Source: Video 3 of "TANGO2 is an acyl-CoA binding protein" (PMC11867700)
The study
Mutations in the human TANGO2 gene cause metabolic crises, heart disease and muscle breakdown. The authors express tagged normal and mutant TANGO2 in cultured human cells to learn where the protein sits, and test the purified protein for lipid binding.

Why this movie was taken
It shows a mutant in which three conserved residues near the start of the protein (LIL) are changed to AGA; a companion movie shows normal TANGO2. HepG2 cells were transiently co-transfected with TANGO2.∆LIL-mScarlet (red) and GPAT4.hairpin-NeonGreen (green), a marker of lipid droplets. Yellow means red and green signal overlap in the image. Hoechst-33342 (blue, DNA) was added for 30 min before imaging, but no blue is evident in the first and last frames. Live confocal imaging at 37°C, about 2 days after transfection; single panel. The file has 110 frames, about 22 of them distinct. Frame interval, duration and scale are not given.

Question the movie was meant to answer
Where is the mutant protein relative to the lipid droplet marker, and does this change over time?

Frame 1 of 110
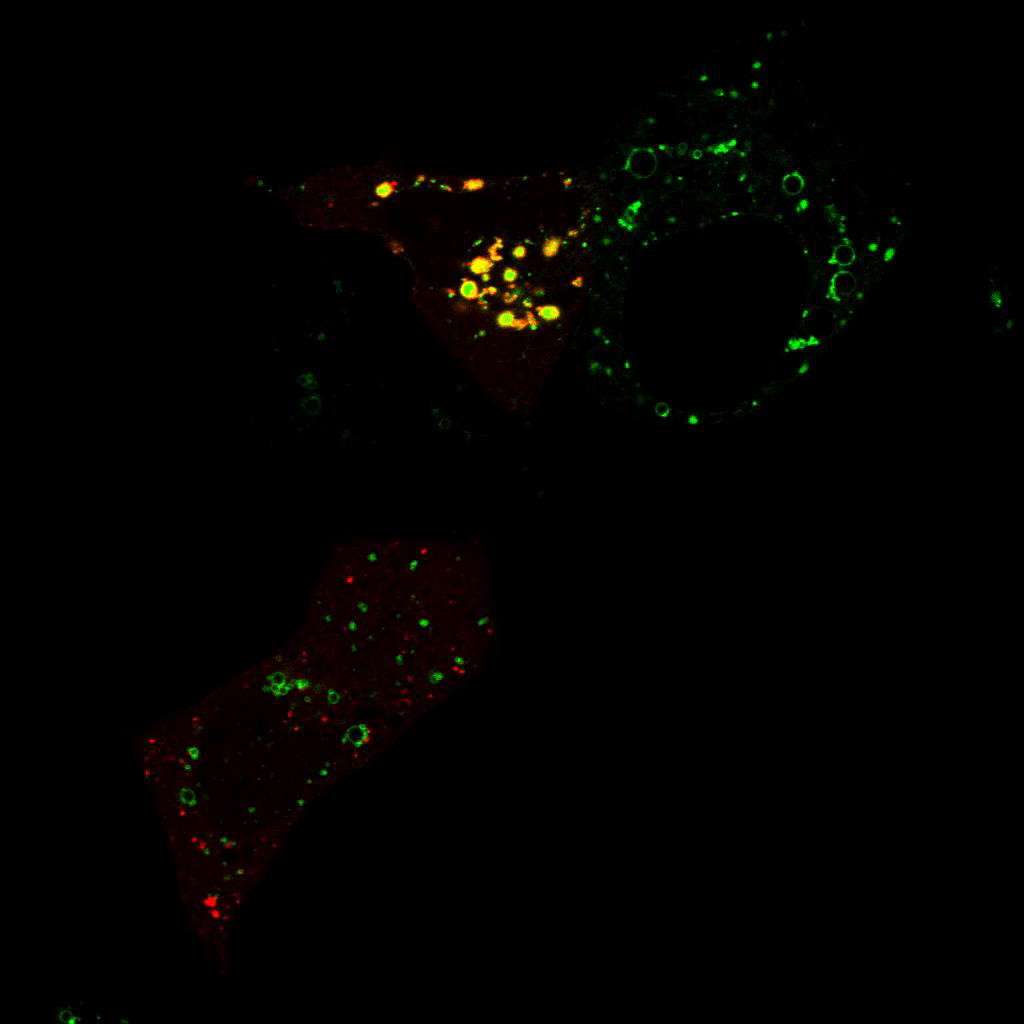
HepG2 cells, a human liver cancer line, store neutral lipid in droplets: an oil core under a single phospholipid layer. The GPAT4 hairpin embeds in that layer, reaching it from the ER in other work (PMC13278972), so it outlines larger droplets as rings with unlabelled cores. Normal TANGO2 is placed mainly at mitochondria, with enrichment where they meet ER and droplets (PMC10042531); in the companion movie it lies in long threads. The movie asks whether TANGO2 lacking its LIL residues still associates with droplets.

The mutant shows no such thread network here, as expected if it holds mitochondria poorly. In the elongated cell with dispersed mutant, about 85% of its signal is diffuse in the cytoplasm and the rest sits in small puncta, mostly separate from the GPAT4-ringed droplets. A few puncta lie against droplets, and two small structures carry both signals: a faint ring beside the main droplet cluster and a droplet near the narrow tip. In the other co-expressing cell, the mutant overlaps the marker in clustered, filled bodies, several with a mutant-rich rim around a GPAT4-rich centre. Aggregates or degradative compartments are possible, as are ordinary droplets with a saturated marker: a cell without visible TANGO2 in the companion movie also has filled GPAT4 bodies. The neighbouring cell has bright GPAT4 rings with almost no mutant-channel signal, so marker bleed-through is unlikely to explain the overlap.

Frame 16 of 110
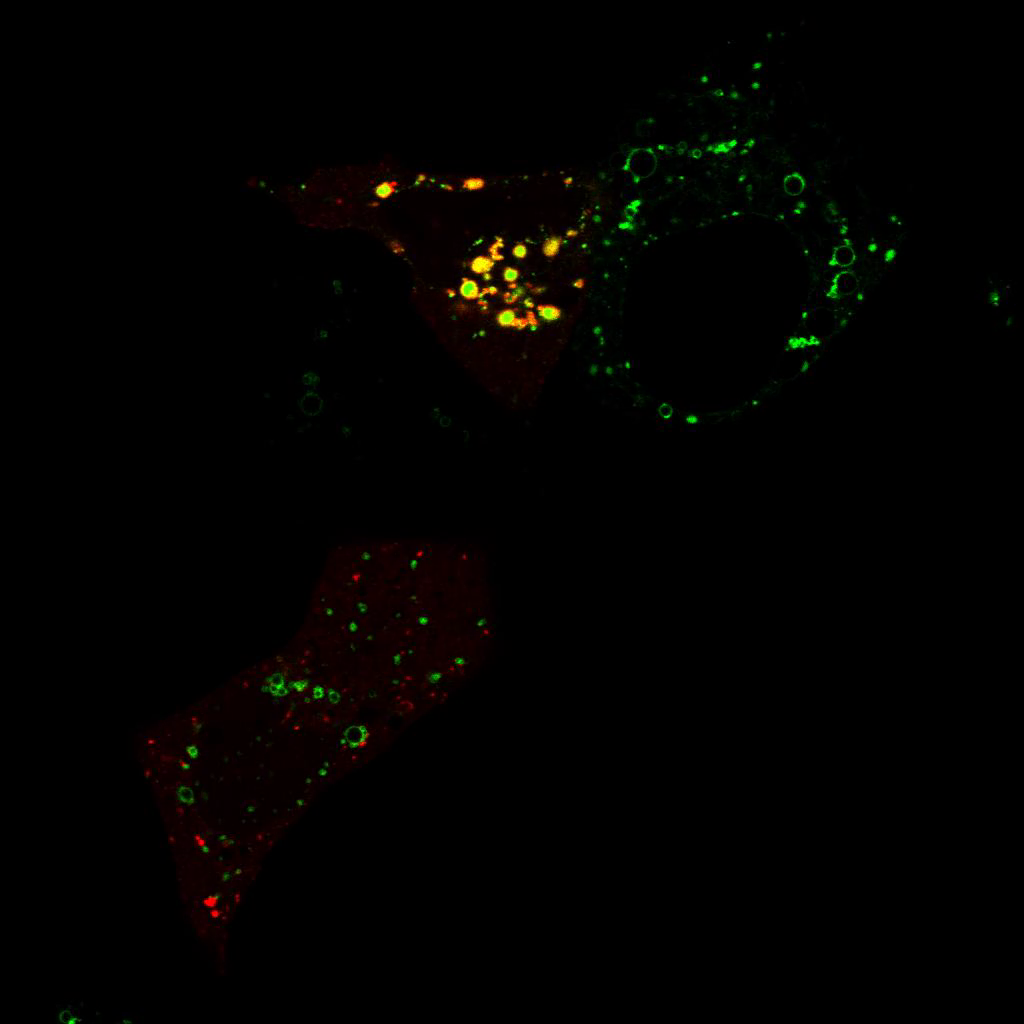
In both co-expressing cells, the mutant keeps its starting arrangement: it does not visibly redistribute onto or off GPAT4-marked droplets. The large shared bodies hold their positions, overlap and, in several, the GPAT4-rich centre with a mutant-rich rim. That persistence makes chance crossing unlikely, but stable aggregates, degradative compartments and tethered droplets would all look like this. Molecules could also be exchanging within the bodies unseen.

The dispersed-mutant cell is livelier. Just behind its narrow tip, two mutant puncta that began separate now touch, with a small GPAT4 droplet still against one of them. They may be clumping, docking or only overlapping, since fusion cannot be resolved here. The brightest mutant pair, nearer the tip, barely moves. Mutant signal remains beside the largest ringed droplet, suggesting lasting proximity there, though not necessarily binding. Near the cell edge beyond that droplet, an arc of mutant present from the start still curves round a darker centre, perhaps part of another organelle's surface. The droplet near the tip and the faint ring by the main cluster both still carry both signals, so a little mutant may coat rare droplets. Droplets mostly jostle locally, probably confined by cytoskeleton and ER.

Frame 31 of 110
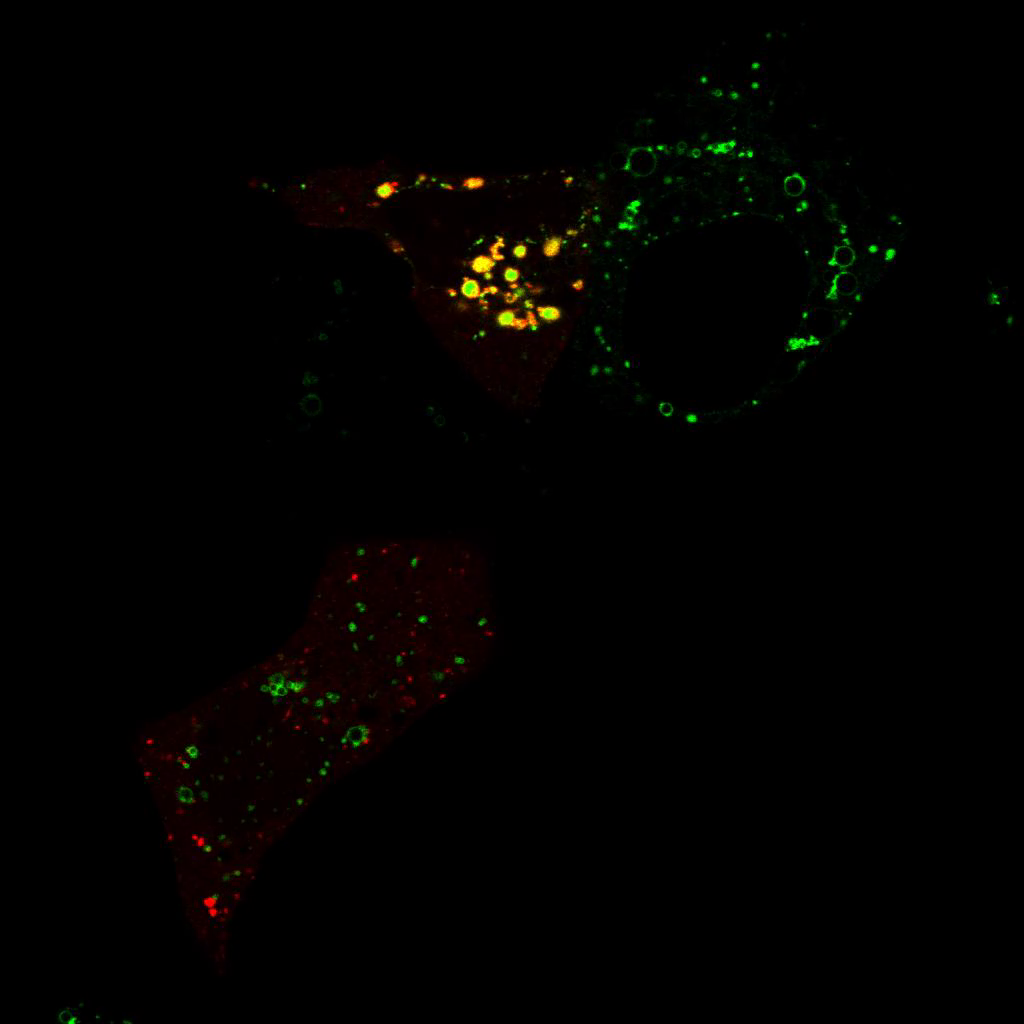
The mutant still does not shift onto or off the GPAT4-marked droplets. The large shared bodies keep their positions and layered look and neither visibly fuse nor separate. The bodies sit beside a darker zone that is probably the nucleus. In other cells, both aggregates and lysosomes often collect near the nucleus, so this position does not decide between them.

In the dispersed-mutant cell, the brightest mutant pair near the narrow tip is drawing together: the gap between its two members has closed by about a fifth since the start and their edges now meet. Slow clumping or a shared tether would do this. The droplets are also less fixed: the short row beside the main GPAT4 cluster has broken up, with some members shifting and others dimming, probably as they move out of the focal plane. Shrinkage cannot be excluded. Mutant signal stays beside the largest ringed droplet, strengthening the case for lasting proximity, while most puncta remain apart from the marker. The mutant arc near the cell edge is now a diffuse patch, as expected if a rounded organelle tilts or moves through focus.

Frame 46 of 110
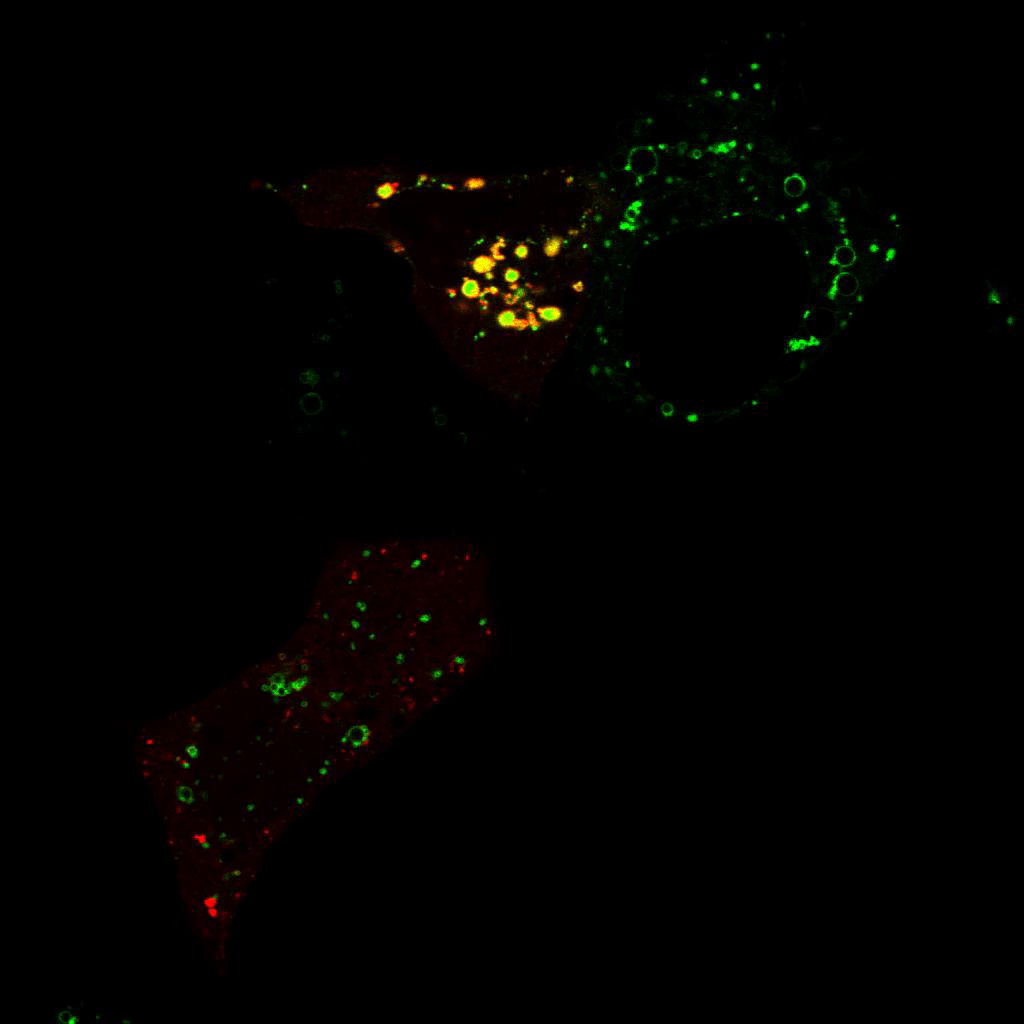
The mutant still does not move onto or off GPAT4-marked droplets as a population. The large shared bodies keep their positions and layered look. Large droplets in the neighbouring cell, which has no visible mutant, are almost as still, so stillness alone does not mark the shared bodies as aggregates.

The dispersed-mutant cell remains more dynamic, its droplets shifting roughly twice as far between images as those in the other two cells, probably as they jostle through a thinner or more open cytoplasm. Just behind the narrow tip, the two mutant puncta that had met stay in one compact, irregular cluster, and the brightest pair nearer the tip is now also joined along a narrow contact. Mutant deposits there meet and stay together, which suggests clumping or shared tethering, although each pair member remains distinguishable and fusion is not shown. A small GPAT4 droplet stays beside the cluster, and another beside the brightest pair. Mutant signal by the largest ringed droplet is fainter but present. These lasting neighbours suggest local contact or shared confinement; only the small dual-signal droplet near the tip and the faint ring by the main cluster look coated.

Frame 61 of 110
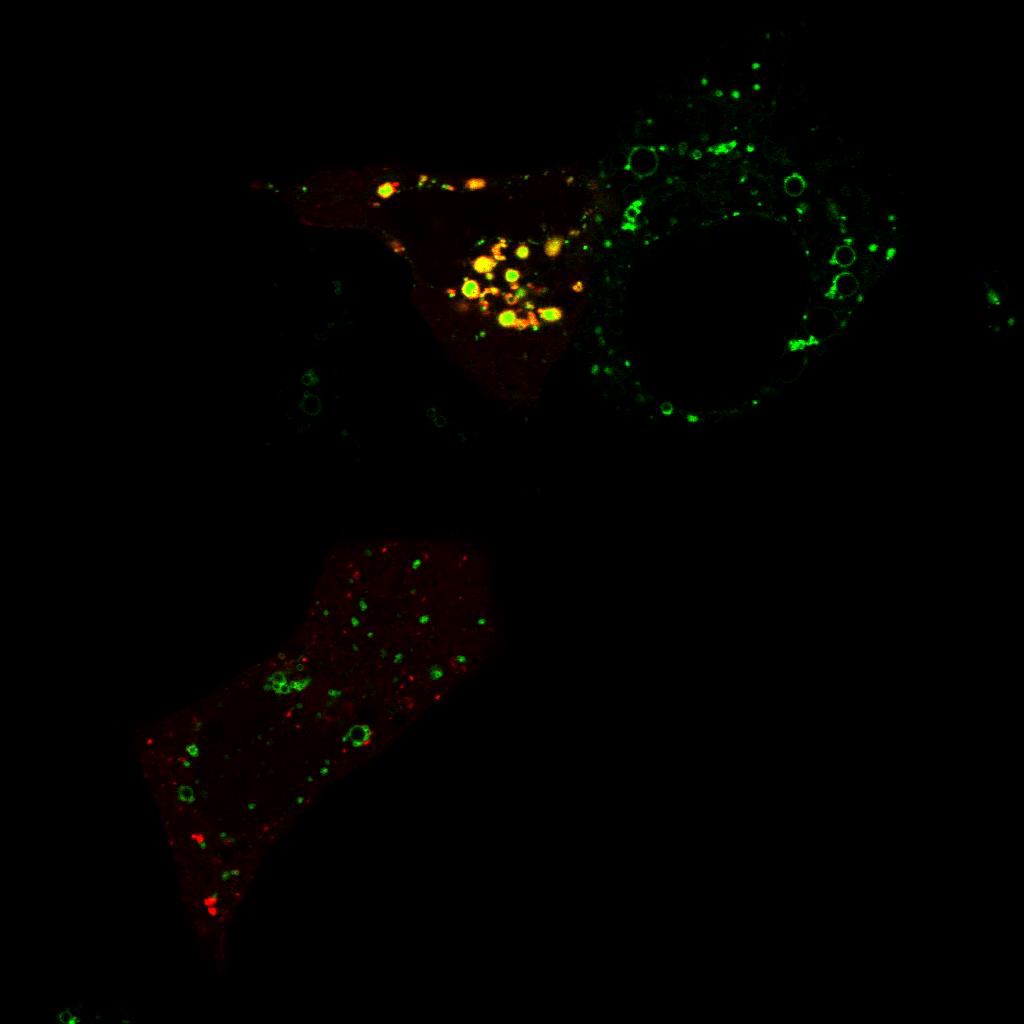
The mutant's distribution is essentially unchanged: no visible population moves onto or off GPAT4-marked droplets. The shared bodies keep their positions and layered look, still without visible fusion or separation. That again points to a stable or slowly changing arrangement, but does not identify what the bodies are.

In the dispersed-mutant cell, the mutant cluster just behind the narrow tip and the joined brightest pair both stay together, making a brief crossing unlikely for either. Each keeps its small GPAT4 droplet alongside, so these contacts outlast the jostling of other puncta. Near the edge at the broad end, mutant signal also persists beside a GPAT4 droplet without enclosing it, and the punctum against the largest ringed droplet is bright again. Of two small neighbouring droplets near the tip, one brightens, probably by moving into focus, though marker recruitment cannot be excluded. The other is the dual-signal droplet, which keeps mutant and marker at a similar level and so looks stably coated. Side-by-side contact with a few droplets therefore persists, while most mutant puncta stay apart.

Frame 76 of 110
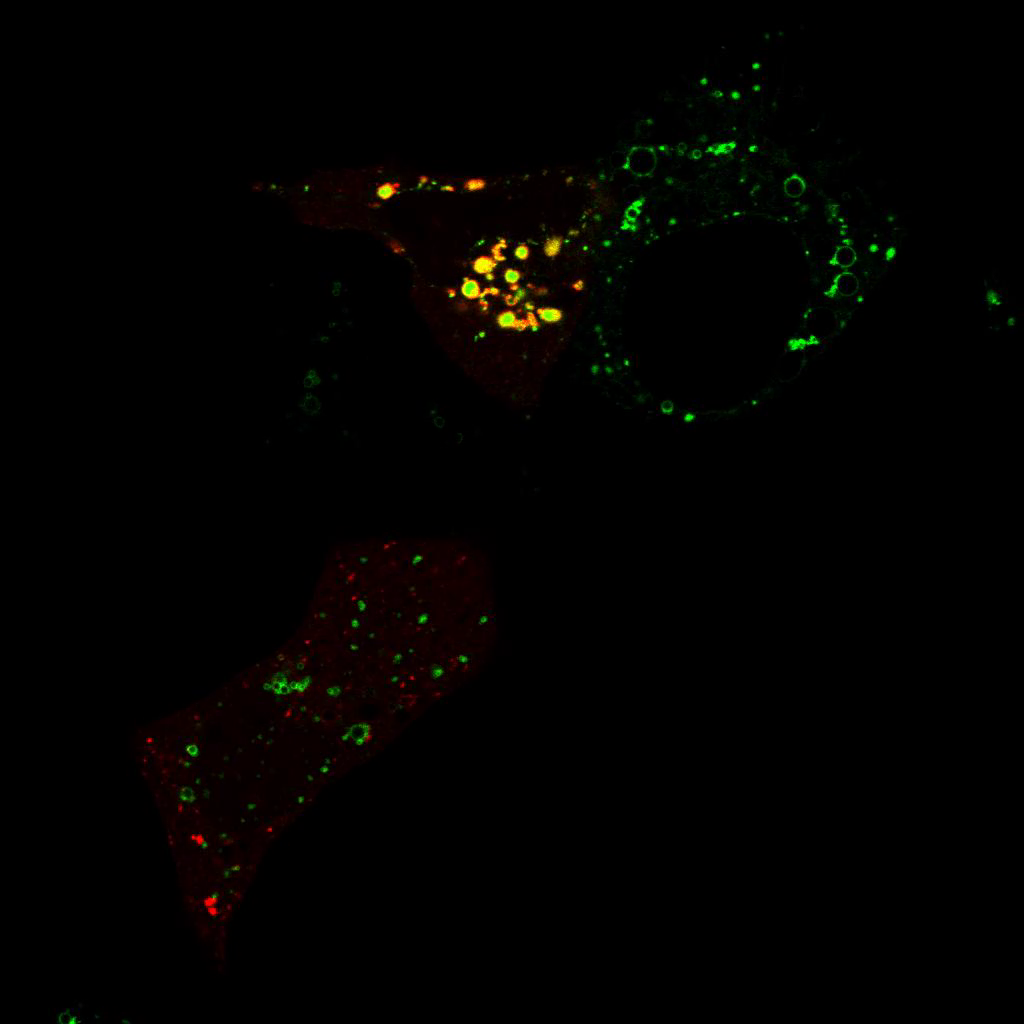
The mutant still shows no net movement onto or off GPAT4-marked droplets. The shared bodies keep their positions, filled centres and mutant-rich rims, so whatever holds the two proteins together there remains stable at this resolution.

In the dispersed-mutant cell, the contacts near the narrow tip persist: the irregular mutant cluster and the brightest mutant pair each keep their small GPAT4 droplet alongside, without the mutant spreading around it. By contrast, mutant signal beside the droplet near the edge of the broad end is weaker, so that contact may be looser or the punctum may be leaving focus; the punctum at the largest ringed droplet has dimmed too. The small droplet near the tip that had brightened has dimmed again, which favours focal movement over marker recruitment, while the dual-signal droplet beside it keeps both signals. Small GPAT4 rings at the main droplet cluster also rearrange without clear fusion, as expected for droplets jostling in a crowded cytoplasm. Some side-by-side contacts therefore outlast others, while most mutant puncta remain separate.

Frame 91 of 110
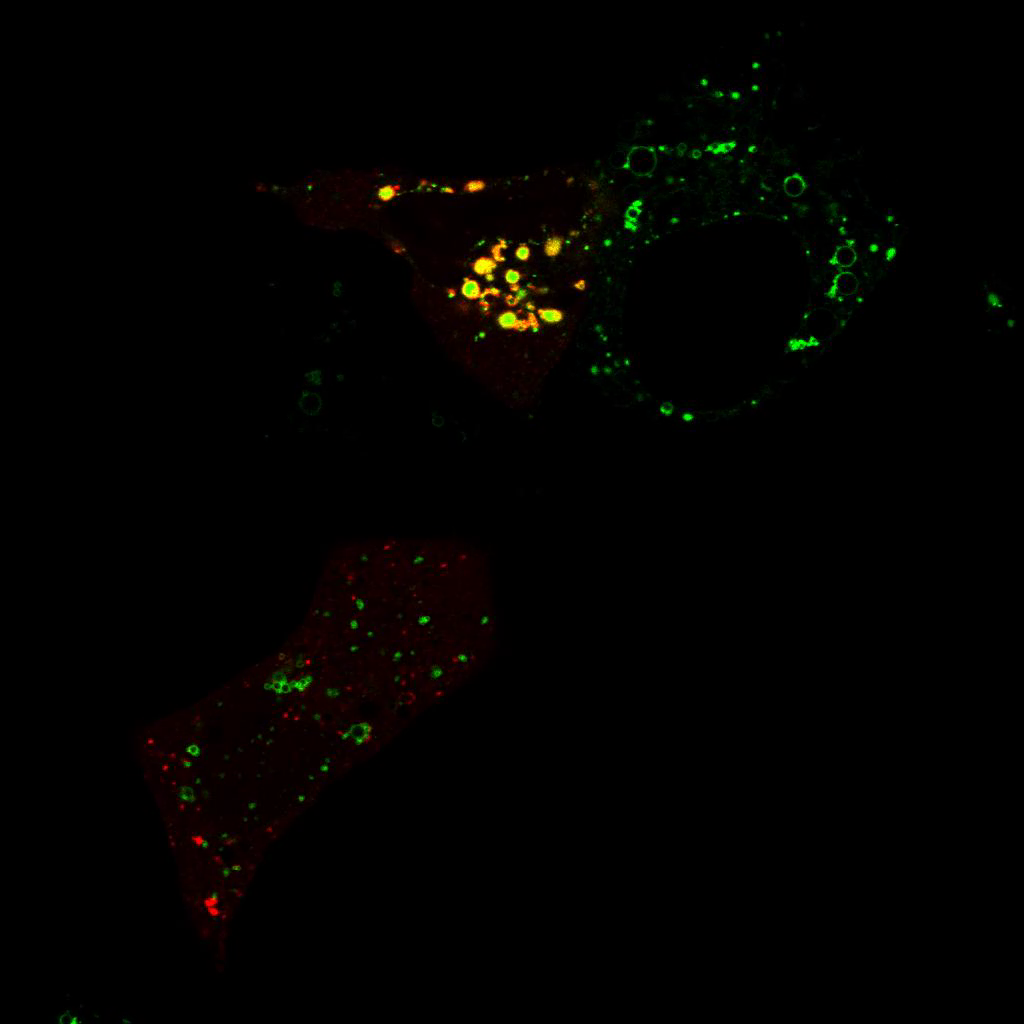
The mutant again shows no net movement onto or off GPAT4-marked droplets, and the layered shared bodies remain in place without visible fusion or separation.

In the dispersed-mutant cell, the mutant cluster and joined brightest pair near the narrow tip each still touch a small GPAT4 droplet. Contacts at the largest ringed droplet are changing: the punctum that has lain against one side has faded, while another mutant punctum now touches the small GPAT4 structure projecting from the opposite side. Mutant deposits therefore come and go around this droplet, by real movement or through focus, without spreading over it. Other puncta along the cell's edge behind the tip shift or brighten, probably as they pass through focus.

Near the cell edge beyond this droplet, the mutant patch has opened into a small ring with a dark core, where the earlier arc lay. A small GPAT4 spot touches its margin, but the marker does not encircle it. A rounded organelle moving through focus, perhaps a vesicle, a swollen mitochondrion or a droplet lacking marker, would fit, although without an organelle marker this is a guess. The faint small ring beside the main droplet cluster still carries both signals, so rare mutant coating of a droplet cannot be excluded.

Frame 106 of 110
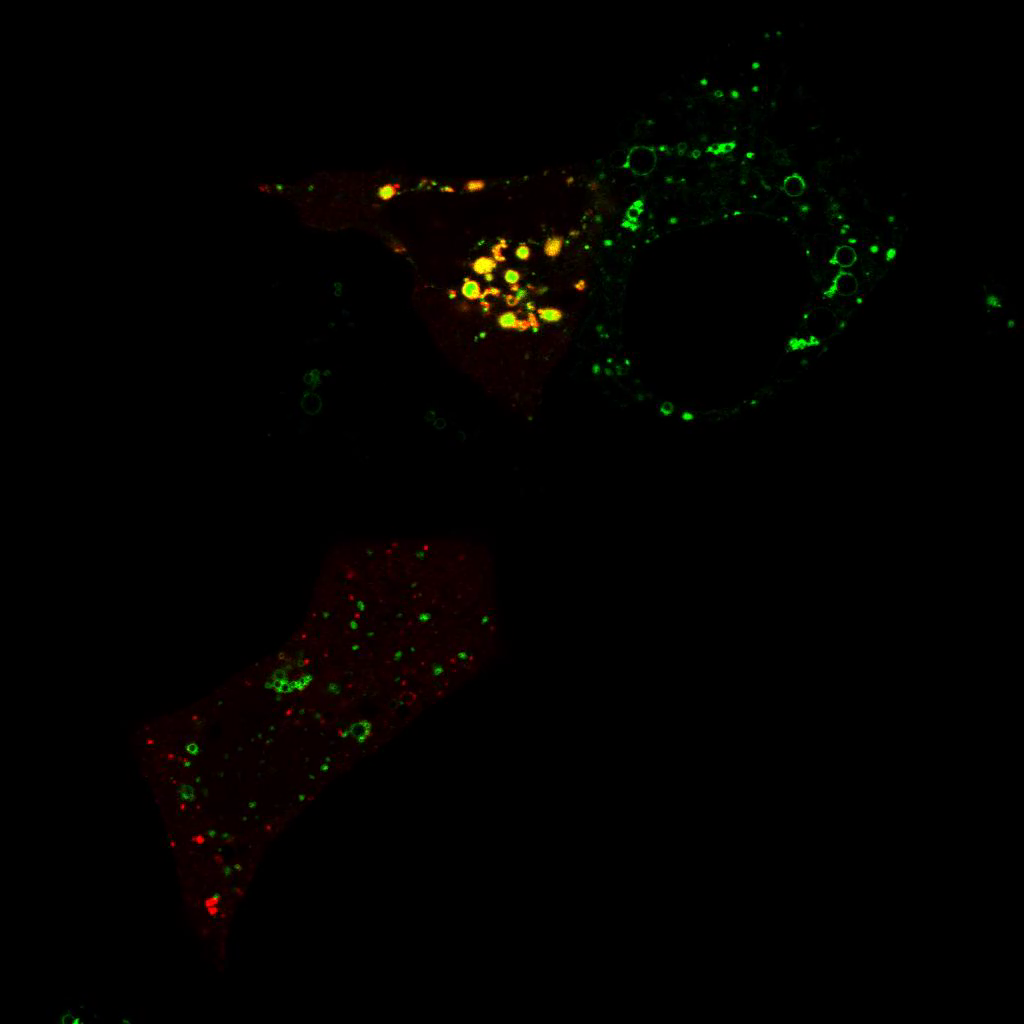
The mutant ends this interval much as it began, with no net movement onto or off GPAT4-marked droplets. The layered shared bodies still neither fuse nor separate, and about 94% of the concentrated mutant in that cell's cluster still lies on marker.

In the dispersed-mutant cell, one contact has come apart: the small GPAT4 droplet that lay against the mutant cluster behind the narrow tip has moved round it and away, while the cluster itself stays compact. It can be followed through the intervening images, so a real separation is more likely than a different droplet coming into focus. This contact was long-lived but reversible. The joined brightest pair nearer the tip keeps its droplet. At the largest ringed droplet, little mutant is left on the side it first occupied; a punctum still touches the GPAT4 projection on the other side.

The small mutant ring near the cell edge, the faint dual-signal ring beside the main cluster and the dual-signal droplet near the tip all persist, making chance alignment unlikely. Thus most mutant puncta in this cell stay off droplets, with limited, partly reversible contacts. Why the two cells differ is unresolved; expression level is one possibility.

